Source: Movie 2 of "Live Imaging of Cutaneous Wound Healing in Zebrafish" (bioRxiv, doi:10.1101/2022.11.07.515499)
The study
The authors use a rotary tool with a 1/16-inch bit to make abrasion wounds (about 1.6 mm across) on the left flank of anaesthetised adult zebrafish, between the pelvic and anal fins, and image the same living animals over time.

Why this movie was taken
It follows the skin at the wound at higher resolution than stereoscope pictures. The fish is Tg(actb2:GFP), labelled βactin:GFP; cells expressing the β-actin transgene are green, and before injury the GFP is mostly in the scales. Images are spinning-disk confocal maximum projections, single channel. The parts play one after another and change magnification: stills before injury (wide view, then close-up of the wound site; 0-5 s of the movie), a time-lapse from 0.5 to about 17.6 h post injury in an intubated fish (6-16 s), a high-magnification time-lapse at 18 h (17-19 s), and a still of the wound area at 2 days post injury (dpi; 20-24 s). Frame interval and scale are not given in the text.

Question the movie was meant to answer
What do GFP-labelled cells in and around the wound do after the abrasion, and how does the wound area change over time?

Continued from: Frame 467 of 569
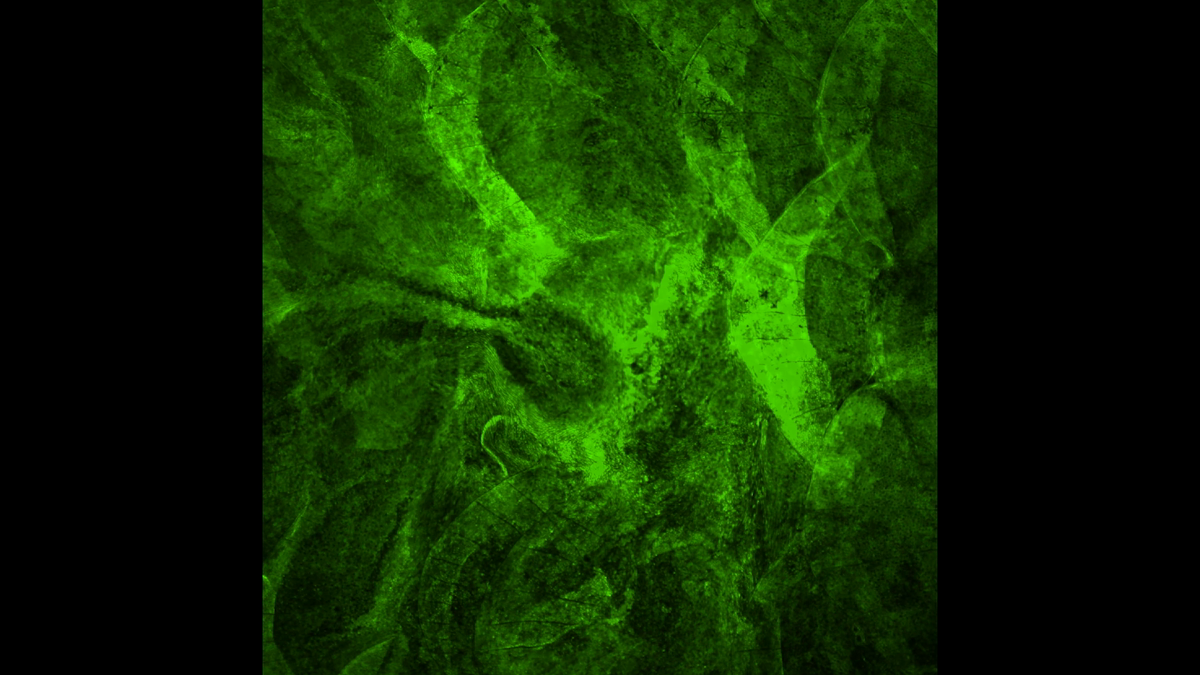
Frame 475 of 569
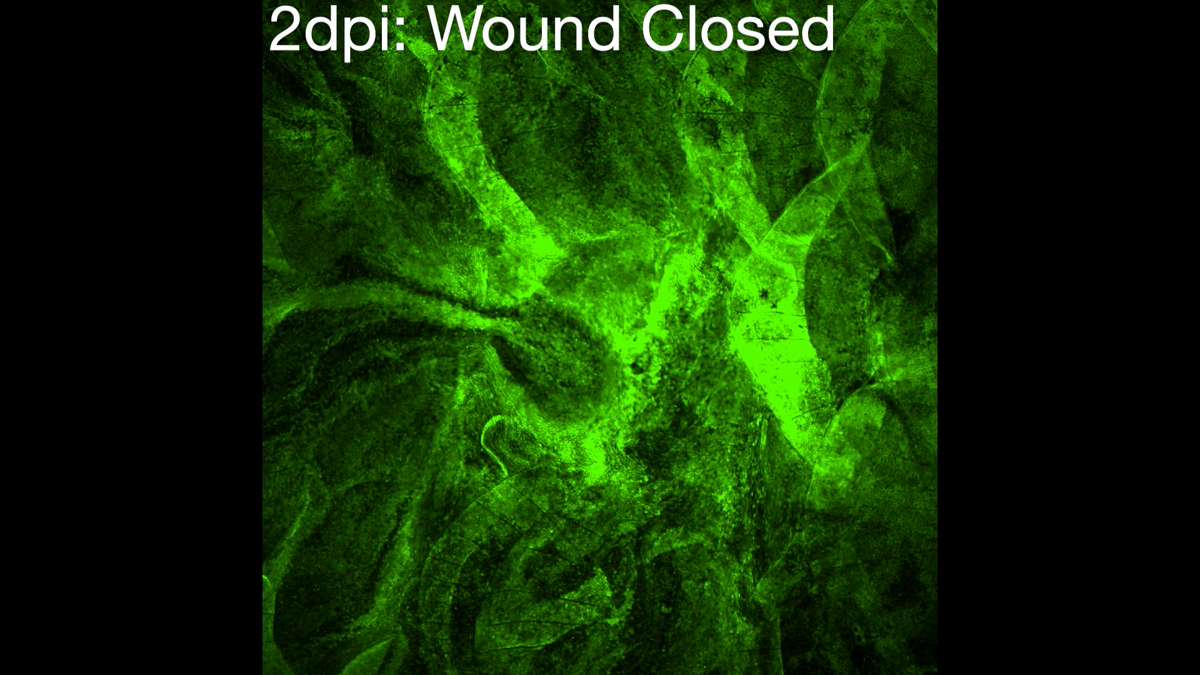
The wound is covered by 2 dpi according to the authors' caption, "Wound Closed", and the labelled tissue is consistent with this: no free, jagged sheet margin now crosses the bed. The sharper contrast is only the 18 h view finishing its fade, not rising GFP expression.

The settled still shows that the skin sealed without regaining its lattice. Toward the front, several roughly parallel folds fan out from the dim oval, so the cleft in my last note belongs to a wider set. The skin there is probably puckered by tension toward the closure point, although lost scale support could also wrinkle it. Fine, mottled GFP continues across the oval, as a dim cell sheet would look; it may be a late-closing spot or a depression.

The hooked strand beside the oval persists, so it is 2 dpi tissue, perhaps a scale or fold edge. The ventral bed remains irregular, with no clear new scale. Barrier repair has thus probably preceded scale repair, though a GFP-poor centre cannot itself prove coverage.

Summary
Adult zebrafish flank skin is a thin living epidermis over overlapping bony scales, which their osteoblasts make and maintain. Before injury (0-5 s of the movie), βactin:GFP outlined a regular scale lattice. By about 0.5 h after abrasion, a broad GFP-poor gap crossed several scale territories, with jagged flaps and fragments. Closure began at once: a narrow dorsal cleft was bridged in roughly a quarter of an hour. Until about 9.5 h, assuming uniform playback, labelled sheets, probably keratinocytes, advanced unevenly. The dorsal margin pushed down in a V whose edge later drew back, and a tongue fanned in from the rear, while the long front edge barely moved. Shrinkage then nearly ceased and had stalled by 14 h, as GFP points multiplied in the bed. At 18 h, many separate labelled cells lay there, many of them mobile, probably leukocytes. By 2 dpi the free margins had gone and labelled tissue crossed the area, but it was folded and its original lattice was not restored. Barrier repair thus probably preceded scale repair.

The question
The movie answers this partly. Labelled tissue is lost at the wound, and a dorsal cleft closes while the view is still dissolving (frames 150-159). Sheets then spread inward from parts of the margin and shrink the gap unevenly (159-279). The GFP-poor area falls by about a quarter to two-fifths in all, depending on the brightness cut-off, and hardly changes late (279-376), while GFP points in the centre roughly double. At 18 h about two in five of the trackable bodies in most of the bed shift within minutes while the sheet stays still (412-443). By 2 dpi no open margin remains, consistent with the authors' "Wound Closed" caption (475). Complete labelled coverage arose between 18 h and 2 dpi and was not filmed. One channel cannot identify cell types, distinguish immigration from new transgene expression, or reveal unlabelled epidermis, so the GFP-poor area is not a reliable measure of open wound.

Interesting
First, dorsal and rear tissue advanced while the long front edge hardly moved, and the front-dorsal cleft closed within minutes although a labelled gap remained at 17 h. In other adult zebrafish, wounds about 2 mm wide re-epithelialize at about 250 µm/h (PMC5927524), which would close a wound of this size within hours, so unlabelled epidermis may already have covered the gap; prolonged anaesthesia could also have stalled it. I am confident of the asymmetry but not its cause. A keratinocyte membrane reporter, in fish imaged continuously or intermittently, would test this.

Second, mobile cells surrounded a forked strand at 18 h, among other labelled bodies that stayed still. I am confident that many move, and a companion fish shows neutrophils filling such a wound, but their identity here and any route along a vessel or nerve are guesses. Neutrophil, macrophage and vessel reporters with single-cell tracking would help.

Third, folds fanned out from a dim oval at 2 dpi. They may mark tension at a late closure point, or skin wrinkling without scale support. The folds are clear; the cause is a guess. Filming 18-48 h, depth sections, laser cuts, and comparing scale removal alone with abrasion could separate these.

